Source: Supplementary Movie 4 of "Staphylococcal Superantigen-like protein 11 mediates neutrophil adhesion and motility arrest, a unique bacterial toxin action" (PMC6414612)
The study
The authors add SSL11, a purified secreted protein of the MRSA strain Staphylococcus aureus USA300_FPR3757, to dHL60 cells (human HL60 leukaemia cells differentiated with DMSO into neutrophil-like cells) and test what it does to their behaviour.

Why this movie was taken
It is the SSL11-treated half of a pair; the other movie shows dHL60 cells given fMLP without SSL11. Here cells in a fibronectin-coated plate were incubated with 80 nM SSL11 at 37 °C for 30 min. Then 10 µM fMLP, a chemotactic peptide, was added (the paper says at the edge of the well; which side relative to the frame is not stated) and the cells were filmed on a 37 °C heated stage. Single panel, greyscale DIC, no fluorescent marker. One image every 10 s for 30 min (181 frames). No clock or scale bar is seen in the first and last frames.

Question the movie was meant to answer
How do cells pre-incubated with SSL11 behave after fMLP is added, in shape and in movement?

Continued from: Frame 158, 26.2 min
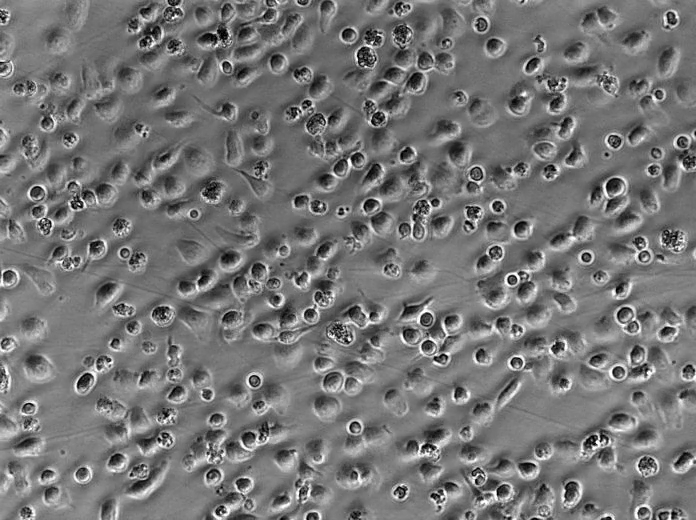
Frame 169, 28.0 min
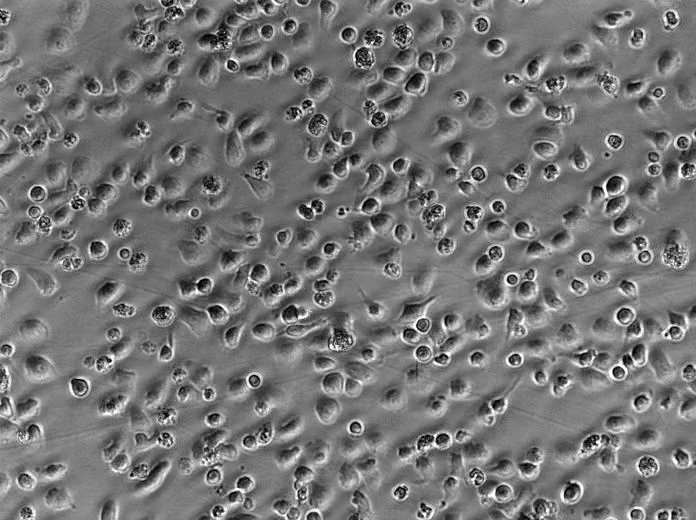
Contraction can carry a tethered cell to the other end of its own track, leaving the opposite end stuck. Beside the large empty patch, the spindle lengthens from about 27.0 min as its body shifts toward the old anchor. By 28.0 min it is a compact cell there, trailing a thin tail toward where its body used to be. This looks like a reversal of front and rear, like that of the teardrop cell near the right edge much earlier. The body now lies about two and a half cell diameters from where it sat at 24.0 min.

Below and left of centre, a column of cells includes one stretched into a long strand until about 27.7 min, which then gathers into a teardrop with a short tail. Myosin II probably drives this recoil against surviving adhesions. Left of the persistent central spindle, a tailed cell spreads and rounds up in turn, still on the tail it drew out about ten minutes ago. The upper-left tail also holds.

The strand toward the granular clump is no longer evident, as its apparent owner lies flat beside it. Small cells still bunch and separate, with no evident shared heading.

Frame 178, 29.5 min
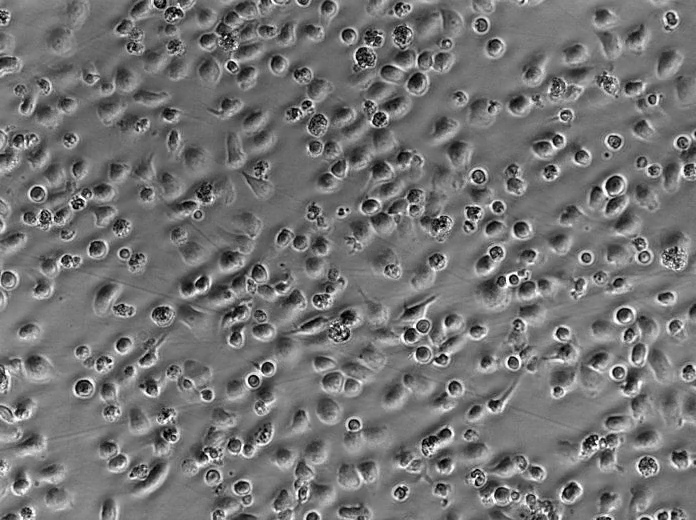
At almost 30 minutes, the cells still have working cortices, and old anchors still restrain some of them. Beside the large empty patch, the compact cell stays at the end of its track, but from about 28.7 min its thin tail thickens into a tapered wedge. Cytoplasm has probably flowed back into it, so the reversal I described has not become sustained travel. The central spindle narrows its body but keeps its process, while the tailed cell to its left flattens into a faint, spread shape with the process still visible. Adhesive spreading can therefore continue while a tail remains attached.

Next to the granular clump, a flat strip draws into a spindle with a fine tail, probably under myosin II tension. Small cells meanwhile regroup, some lining up beside the grainy spread cell, with no shared heading. Overall, cells pre-incubated with SSL11 change shape vigorously and some crawl, but many gain little ground. Failed rear release fits the tethered subset; only comparison with untreated cells can attribute it to SSL11.

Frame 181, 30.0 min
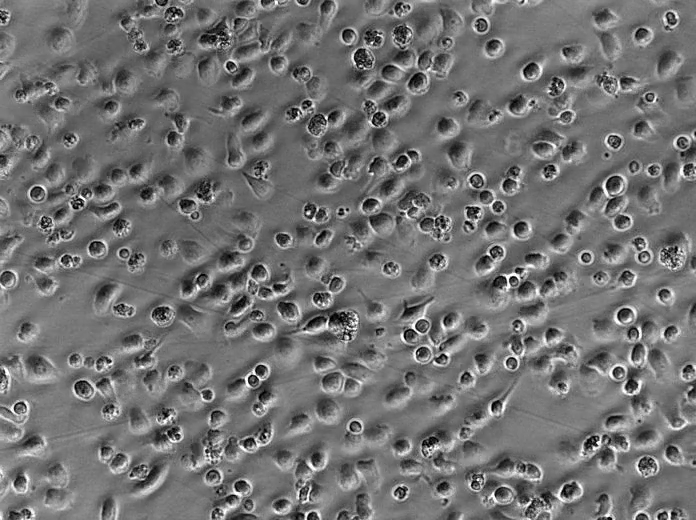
The cells end the recording still contracting and spreading, with several rears still anchored. Beside the large empty patch, the tapered wedge empties again: the cell body rounds up by 29.8 min and the tail thins to a strand without the body advancing. Cytoplasm is probably shuttling along a fixed track under myosin II tension. The central spindle also holds, while the upper-left tail persists but is shorter than before, so it has partly retracted. Next to the granular clump, the spindle gathers into a teardrop with its tail still pointing away, while the clump turns upright, probably pushed or pulled by that neighbour.

Beside the grainy spread cell, a ragged cell flattens to a faint curved edge, and by 30.0 min a ragged cell lies at the end of the short file, possibly the same one. Below it, another cell stretches into an arc by 29.8 min, then compacts.

Across the movie, SSL11-treated cells therefore keep protrusion, contraction and some crawling, but many stay tethered and no shared heading emerges. That fits impaired detachment more than lost motility. In the authors' fMLP-only movie cells hold their places far less, and in the SSL11-only movie of this same field they were already about as static, so SSL11 is the likely cause and fMLP did not free them.

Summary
Neutrophil-like cells crawl by coupling actin-driven protrusion at the front to myosin II contraction and adhesion release at the rear. In these SSL11-treated cells on fibronectin, the cortex kept working while travel was uneven. At 0.0 min the population was already mixed: flat spread cells, round cells, some with tails, and granular cells that were probably dying. Some tethers predate fMLP: the authors' SSL11-only movie ends on this same field, with the central spindle and the stalked cell left of centre already tailed. Throughout, small cells crawled and regrouped within a minute or two, while many spread cells stayed near their starting positions. In a tethered subset, bodies advanced, contracted and recoiled with one end still fixed. The spindle kept its process and a straight tail beside the empty patch stayed in place for most of the movie. Complete release was rare but did occur: a reversed teardrop cell lost its tail by about 11 min. The molecular steps are inferred from shape, since nothing was labelled.

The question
After SSL11 and fMLP, many cells are flat or spread, some are drawn into tailed or spindle shapes, and their outlines keep changing. Movement is split: some cells crawl, but most stay close to where they began, and those that move share no heading (mean direction strength 0.08, where 1 would be perfect alignment), though the fMLP side is unknown. Compared with the authors' other movies, the local cell pattern was still recognisable after 5 min at about 59% of positions here, 56% late in SSL11 alone, and only 18% with fMLP alone. So SSL11-treated cells did not become measurably more mobile after fMLP, and the restraint very probably comes from SSL11. The fMLP-only movie is a different field, so the exact percentages should not be over-read. Failed rear release fits the tailed cells (10.2, 23.3, 28.0 min); broad adhesion could hold the untailed spread cells.

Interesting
First, tethered cells shuttle along fixed tracks. The teardrop near the right edge reverses at 8 to 10 min, the stalked cell left of centre recoils at 24.0 to 24.8 min, and the cell beside the empty patch reaches its opposite end by 28.0 min. In other work, neutrophils with inhibited myosin light-chain kinase also fail to retract an anchored tail (PMC3808352), but the strong recoils here argue against simple loss of contraction. I am fairly sure of the shuttling, not its cause. Labelled actin, myosin II and integrin, plus myosin inhibition, would test it.

Second, mobile and anchored cells are neighbours throughout. SSL11 binds PSGL-1 (PMC5589262), and ligating PSGL-1 with antibody raises β2 integrin adhesion in HL60 cells (PMC3849276), so cells could differ in PSGL-1 glycans, integrin or bound SSL11. The heterogeneity is clear; its cause is a guess. Tracking cells with labelled SSL11, then staining for CD11b and sialyl Lewis X, could separate these.

Third, the central granular clump turns as crawling cells touch it and lies about four cell diameters away by 17.8 min. Neighbours may be dragging probable dead cells, perhaps an early step of clearance, but floating bodies and two sliding round cells show that flow could contribute. I am fairly sure of the displacement. Death and membrane dyes, without flow, would test this.

